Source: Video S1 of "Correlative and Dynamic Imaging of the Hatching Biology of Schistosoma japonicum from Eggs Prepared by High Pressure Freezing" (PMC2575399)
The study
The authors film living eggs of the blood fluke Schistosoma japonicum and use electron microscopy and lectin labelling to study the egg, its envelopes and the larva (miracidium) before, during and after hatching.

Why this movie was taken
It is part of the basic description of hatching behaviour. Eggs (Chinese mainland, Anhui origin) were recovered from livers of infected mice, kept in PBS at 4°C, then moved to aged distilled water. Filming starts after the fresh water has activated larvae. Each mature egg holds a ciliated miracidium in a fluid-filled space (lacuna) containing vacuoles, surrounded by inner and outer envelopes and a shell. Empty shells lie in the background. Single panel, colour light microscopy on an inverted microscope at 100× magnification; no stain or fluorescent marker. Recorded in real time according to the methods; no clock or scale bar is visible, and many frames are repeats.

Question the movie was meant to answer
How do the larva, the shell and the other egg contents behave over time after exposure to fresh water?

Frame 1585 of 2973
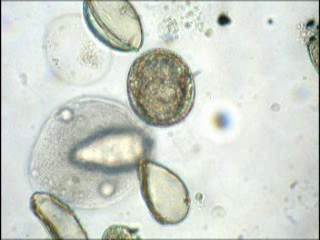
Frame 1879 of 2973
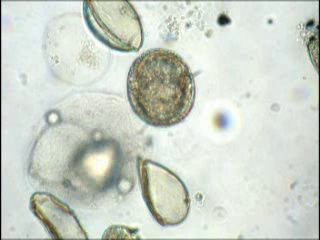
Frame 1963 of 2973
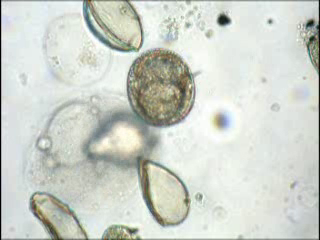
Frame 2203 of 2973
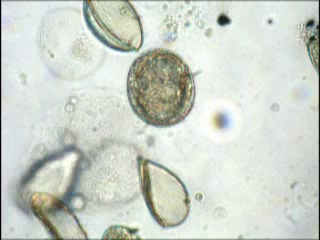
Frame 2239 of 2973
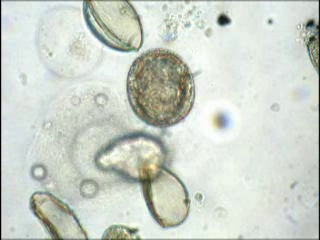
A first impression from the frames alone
The broad end repeatedly faces the barrier and appears to leave first, so larval polarity may be misassigned. At 1585, 1963, 2203, 2207 and 2239 the blunt end is against or beyond the sac border while the narrow tip points inward. At 2323 the broad end lies outside and the narrow end faces the sac remains. The notes favoured the narrow end as the anterior papilla. Either the larva pushes and exits rear-first, or the broad end is anterior and the narrow end is the contracted posterior, since schistosome miracidia can be broader in front. This matters for whether anterior gland secretions could act at the breach. Body shape changes with contraction and tilt, so polarity is not settled.

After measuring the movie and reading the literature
Hatching blood fluke larva pushes broad end first
In one hatching blood fluke larva the broad end met the sac wall in 10 of 21 scored frames and the narrow end in none, and two larvae appear to leave broad end first, which fits the paper's statement that the larva pushes with its front organ, although the front organ itself cannot be seen in these movies.

The first reader saw the larva's blunt end facing the sac wall and apparently leaving first, and asked whether it works rear-first or whether the broad end is its head.

The decisive test, which end leads free swimming, could not be completed. Only every fifth frame is available, the ends are nearly equal at 2326, and only a trailing end shows at 2331. Since the larva often turns about 160 degrees between kept frames, a last-moment flip is not excluded. A visible papilla, or a gland or nuclear marker, would also settle it; neither exists here.

What can be seen favours the broad end. The cited poses are real. In 21 frames of one larva where both ends could be marked, the broad end was close to the wall in 10 and the narrow end in none; at a looser cut the score is 16 to 3. During the escape at 2316-2321 the narrow tip stays by the sac remains while the broad end points into clear water. Video S4, the only other movie with an escape, shows the same pose at 448, and the broader end appears to lead at 451. That makes two escapes of two.

Some measurements went the other way. Steps arriving at a marked pose were broad-forward in 14 of 14, but departing steps in only 4 of 14. Automatic tracking, with few usable frames, gave 13 of 13 and 6 of 9. The narrow tip lies beside the shell edge at 1971 and 2246 and near the wall at S4 frame 421. The marking was unblinded.

The ordinary reading is still best: the broad half is the front. Miracidia swim head-first (established knowledge), the authors write that the larva pushes its anterior organ against the outer envelope, and their Fig 1D shows the broader, cone-capped half at the wall (ends unlabelled). The bare look of the narrow tip is no counter-evidence, because both poles lack cilia. Yet Fig 1A labels the terebratorium on the tapered end of a larva still in its shell. Outline changes with contraction and cannot fix polarity alone.

I conclude that calling the narrow end in the sac 'anterior' is probably wrong for this larva. This corrects a reading of still frames; anterior-first pushing is already in the paper. What remains new is a small count from one larva and the leading-end pose in two. How the sac is opened, and whether secretions take part, is untested.

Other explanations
1. Narrow end is anterior; the larva pushes and exits rear-first (about 10%). For: Fig 1A, bare tip, departing steps 10/14 narrow-forward, narrow tip by the shell edge at 1971 and 2246. Against: contradicts the paper's text on which organ pushes; predicts narrow-end contacts, 0 of 21 at the 0.85 cut and 3 against 16 at 0.75.
2. Shape is no marker: the end meeting the wall is compressed and looks broad (about 10%). For: strong contraction; ends nearly equal at 2326. Against: pear shape, broad end outward, persists at 2316-2321 as the larva comes free.
3. Sampling: with about 160 degree turns between kept frames, direction in the sac is not fixed, and a flip between the last pear-shaped pose and departure is possible in both movies (about 5% that it reverses the reading). It weakens the exit evidence but does not explain the contact count.

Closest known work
PMC2575399 (opened), the source paper, is nearest. Same: anterior-first pushing on the envelope, then escape. Left as new: only a one-larva count linking the broad end to the wall, and the leading-end pose in two escapes.
PMC7542450 (opened, passages): fixed S. japonicum miracidia are pear-, racket- or melon-seed-shaped, with an apical process and gland openings anteriorly. Differs: passages give no hatching polarity and do not say which end is broad.
PMC4931419 (opened, passages): S. mansoni rotation in the egg, bursting and swimming speed. Differs: no leading-end analysis in the passages read.
PMC3040701 (opened, passages): S. mansoni terebratorium is semi-spherical and lacks cilia. Differs: no exit behaviour.
PMC12704881 (opened): no match for the polarity words searched.

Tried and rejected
Background-subtraction segmentation of S1 merged larva and vacuoles; 20 of 235 frames usable. Brightness segmentation of S4 cut off the larva at the shell and was not used. A passing miracidium appears in one kept frame only, 341, motion-blurred, so it gives no direction. Bare tip as a polarity mark rejected: both poles have bare epithelium. Displacement in the sac demoted: turns undersampled. Not run: blinded second scoring, contact scoring in S4, scoring after 1641, and a full-frame-rate track of the exit.

